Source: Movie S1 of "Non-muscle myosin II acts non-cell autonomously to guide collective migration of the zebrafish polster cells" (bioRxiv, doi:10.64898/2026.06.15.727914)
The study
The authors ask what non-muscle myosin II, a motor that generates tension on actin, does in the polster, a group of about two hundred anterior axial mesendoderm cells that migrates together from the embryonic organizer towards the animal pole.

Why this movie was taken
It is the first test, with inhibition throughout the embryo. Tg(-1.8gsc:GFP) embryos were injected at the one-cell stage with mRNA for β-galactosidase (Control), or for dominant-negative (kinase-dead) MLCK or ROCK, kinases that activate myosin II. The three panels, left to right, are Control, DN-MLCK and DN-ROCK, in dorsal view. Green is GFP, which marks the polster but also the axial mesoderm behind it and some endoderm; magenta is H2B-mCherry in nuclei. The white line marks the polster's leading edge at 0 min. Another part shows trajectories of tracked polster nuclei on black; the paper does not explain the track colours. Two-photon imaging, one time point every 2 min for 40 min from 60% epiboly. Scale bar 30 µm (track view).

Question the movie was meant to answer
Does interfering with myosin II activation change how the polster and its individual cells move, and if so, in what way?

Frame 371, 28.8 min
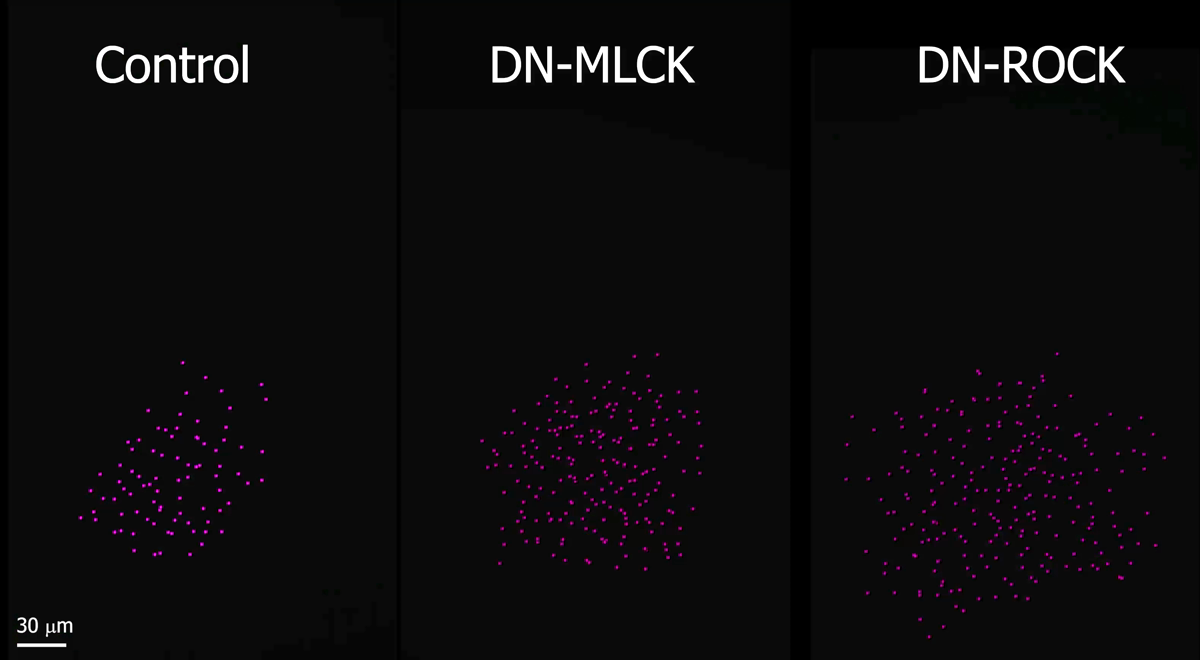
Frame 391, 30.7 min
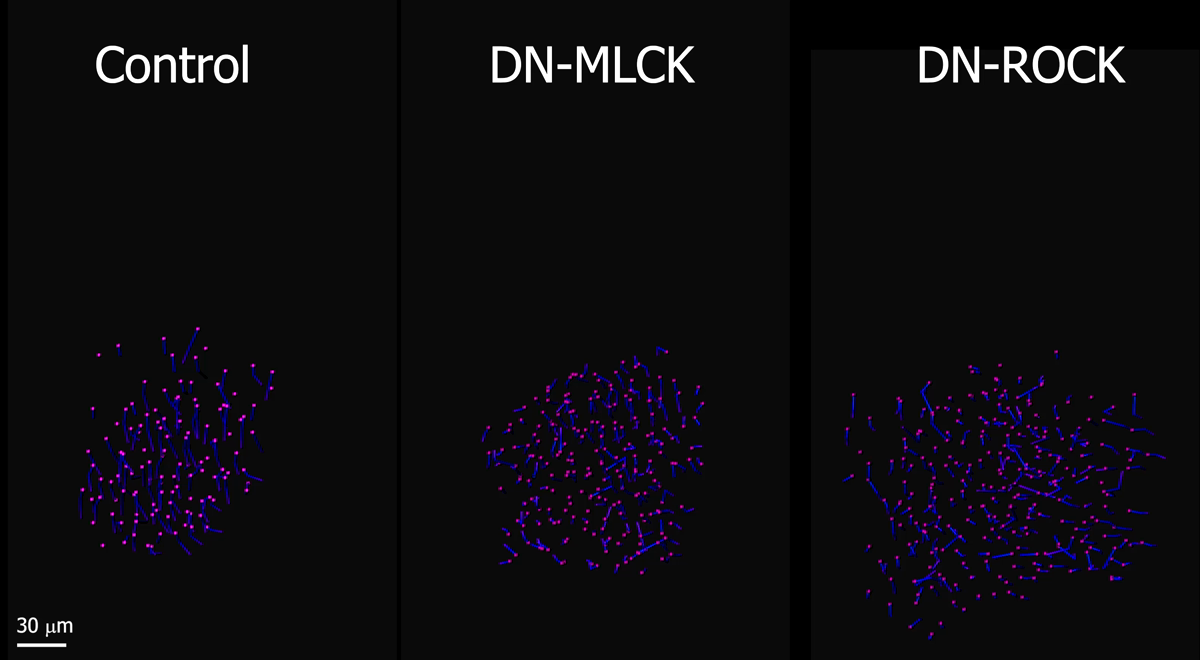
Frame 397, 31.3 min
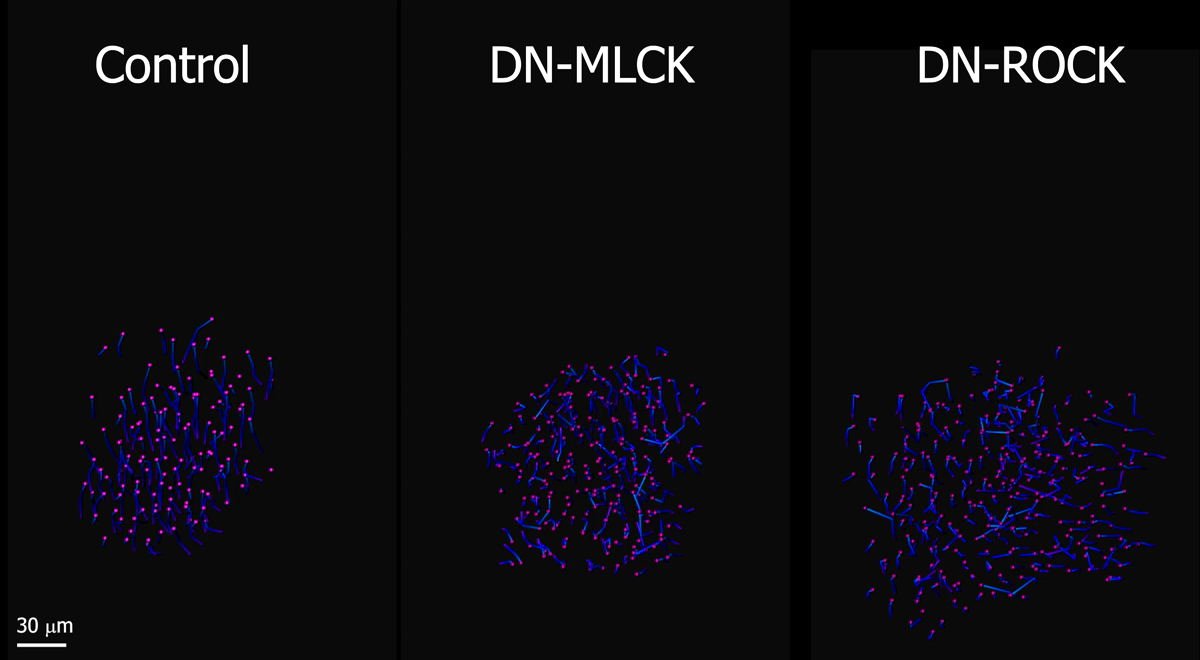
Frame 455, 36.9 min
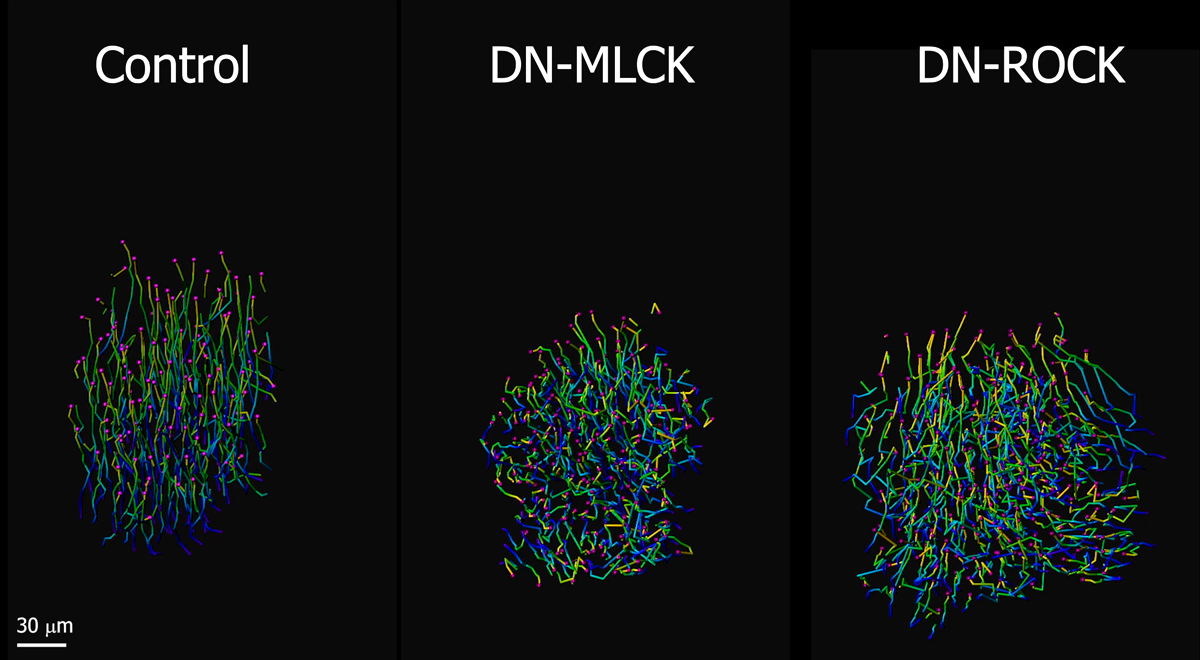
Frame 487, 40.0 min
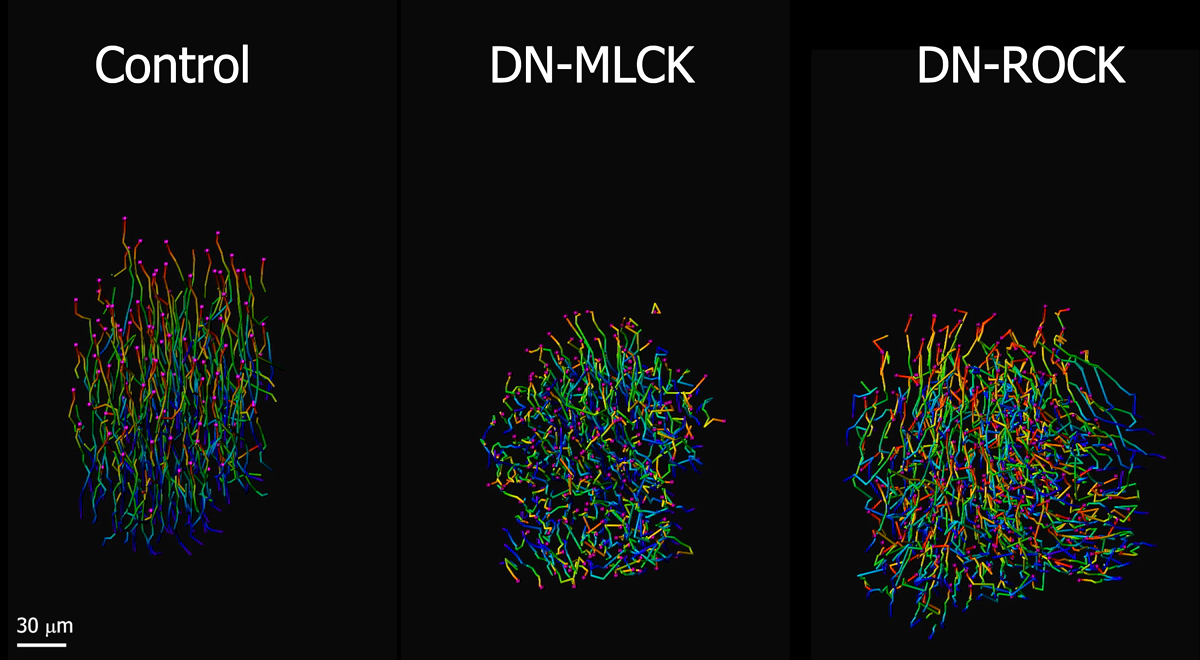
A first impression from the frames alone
Sideways movement is about the same in all embryos; what is lost is mainly the shared animalward component. Frames and notes: median steps fall from about 6 µm to about 3.3-3.7 µm per update in the DN embryos, but sideways spread is similar. Inference: apparent disorder can arise without any cell turning more, because a constant random movement looks more disordered when the directed drift shrinks. Myosin II activation might then set directed force or guidance-coupled speed rather than orientation itself. This differs from a model in which cells actively misorient, and alignment measures that depend only on angle cannot separate the two.

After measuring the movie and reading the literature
Lost forward drift makes cell paths look disordered
In one fish embryo with blocked myosin light chain kinase, polster cells moved sideways about as much per step as in one normal embryo but lost most of their shared forward movement, which by itself reproduces how disordered their steps look; a second inhibitor embryo agrees only on average.

The polster normally advances as a group towards the animal pole. With myosin II activation blocked, it advances less and its cells' paths look tangled. Do cells steer badly, or does ordinary jitter stand out once the shared forward drift shrinks?

The decisive test, scoring protrusion direction in the intact inhibited polster, cannot be run from this movie. The nearest test in the paper goes against the 'not orientation' reading: wild-type cells among inhibited neighbours (28 with DN-MLCK, 29 with DN-ROCK, 35 control) keep protrusion length but randomise direction (Fig. 4F-H). Myosin in neighbours therefore does affect orientation.

What is seen concerns nuclear steps in one embryo per condition. Median axial step falls from 4.90 µm to 0.99 (DN-MLCK) and 1.52 (DN-ROCK), while pooled robust sideways spread is 2.15, 2.03 and 2.34 µm. Sideways spread is within 20% of control in 10 of 11 DN-MLCK updates but only 5 of 12 DN-ROCK updates, because DN-ROCK is unevenly sampled in time: its steps, ectoderm and image changes alternate together. DN-MLCK is the clean case.

Shifting control steps to the DN drift predicts the observed median angle within -0.7° [-5.8, 4.6] and 2.9° [-1.3, 6.6]. On held-out tracks it beats a slowed-and-misoriented model, though it stays above the sampling floor. Full-speed misorientation would need sideways spread of 4.8 µm and is excluded. Raw turning doubles, but drift-removed turning does not rise.

Against the simple model: axial scatter falls about 20%. Over four updates raw sideways spread is larger in both DN embryos, overlapping only after tissue flow is removed. In Movies S2 and S3 sideways spread is never higher than control (0 of 5 inhibited embryos), but it is lower in 5 of 5 after flow removal, and the model over-predicts angles in 3 of 3 drug embryos. The result therefore does not generalise to drug inhibition.

The paper's pooled means for the DN experiments imply a similar non-axial component, and the published median angles lie near those expected from axial loss alone, DN-ROCK in Fig. 1 less well (inference from values read by eye). The paper plots speed, axial velocity and angle but, where I looked, neither the lateral component nor a drift null.

Sin1 loss gives the nearest known phenotype in this tissue. What is left as new is a caution about reading displacement angles, shown in one DN-MLCK embryo and weakly in one DN-ROCK embryo; mechanism is untested.

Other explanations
1. Full-speed misorientation (control step lengths, scattered headings). Predicts lateral SD 4.82 µm against 2.0-2.3. Below 3% in S1.

2. Slower steps plus misorientation (nearest to the paper's wording). Matched to step length and axial median it predicts lateral SD 2.52 and 2.88 µm and angles 66.7° and 57.1°, against 2.04 and 2.34 µm, 59.2° and 49.1°. Worse on held-out tracks with free scale and rotation. For it: it fits DN-MLCK fraction above 90° and DN-ROCK axial spread as well or better, and Fig. 4H shows real misorientation. Only Gaussian rotations of the control steps were tried, so a richer mixture stays open: about 40% as the truer cell-level account.

3. Tracking or localisation noise sets equal scatter everywhere. Against: lateral spread grows with lag nearly as a random walk (MSD4/MSD1 4.7-5.7) and successive residuals are weakly positively correlated. Linking errors exist. About 15% that it matters materially.

4. Embryo drift or display timing fakes the axial loss. Drift and uneven sampling exist, but the axial loss is in the paper's pooled embryos (5 control, 6 DN-MLCK, 8 DN-ROCK; Fig. 1B, E). Below 10% as the main cause. Uneven sampling does weaken the DN-ROCK lateral comparison.

5. Lateral tissue flow from altered convergence (wider polster, Fig. S1C). Probably adds to the raw lateral spread at longer lags, because most of the excess shrinks after flow removal (inference).

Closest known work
Nearest opened: PMC4339552 (Sin1/TORC2, passages). Same tissue, nuclei tracked every 2 min; cells slower, less directed and less persistent, protrusions fewer and randomised. Differs: another gene, and no split into drift and lateral scatter in the passages seen.

PMC2994655 (membrane-to-cortex attachment, passages opened): prechordal plate cells with unchanged instantaneous speed but lower directional persistence and net speed, the pattern of Fig. 3 here. Differs: attributed to blebbing; no drift null in the passages seen.

PMC6365057 (Fz7, passages opened): permissive rather than instructive signal for prechordal plate migration. Conceptually near; no track decomposition seen.

PMC4334969 (T-cell migration statistics, abstract only): general warning that standard measures and drift bias motility interpretation.

What is left as new: only the decomposition in this tissue, showing that control-sized scatter plus reduced drift reproduces the DN angles in the Movie S1 embryos. Biased random-walk kinematics is established knowledge. Boutillon 2022 was not found by my search and not read.

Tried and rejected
- Speed pulses in DN-ROCK as biology: rejected; ectoderm and image changes alternate in step.
- Full-speed misorientation: rejected.
- More persistent sideways walking in DN cells: suggested by robust SD at lag 4, not upheld; same-track MSD ratios overlap (4.73 [3.54-6.16], 5.74 [4.92-6.43], 4.80 [3.98-5.45]).
- Generalising equal lateral scatter to the drugs: rejected; lower after flow removal in 3 of 3 and angle prediction fails in 3 of 3.
- Polster optical flow as an independent check: unusable in DN-MLCK, where it disagrees with the dots, probably following ectoderm.
- S3 DN-ROCK axial drift: vegetalward in the lab frame against a positive pooled value; not used.
- Could not be run: protrusion angles in the intact inhibited polster, and embryo-level replication of lateral spread (per-cell data are not in the material).
- One script stopped on a formatting error after printing its first results; the rest was rerun.

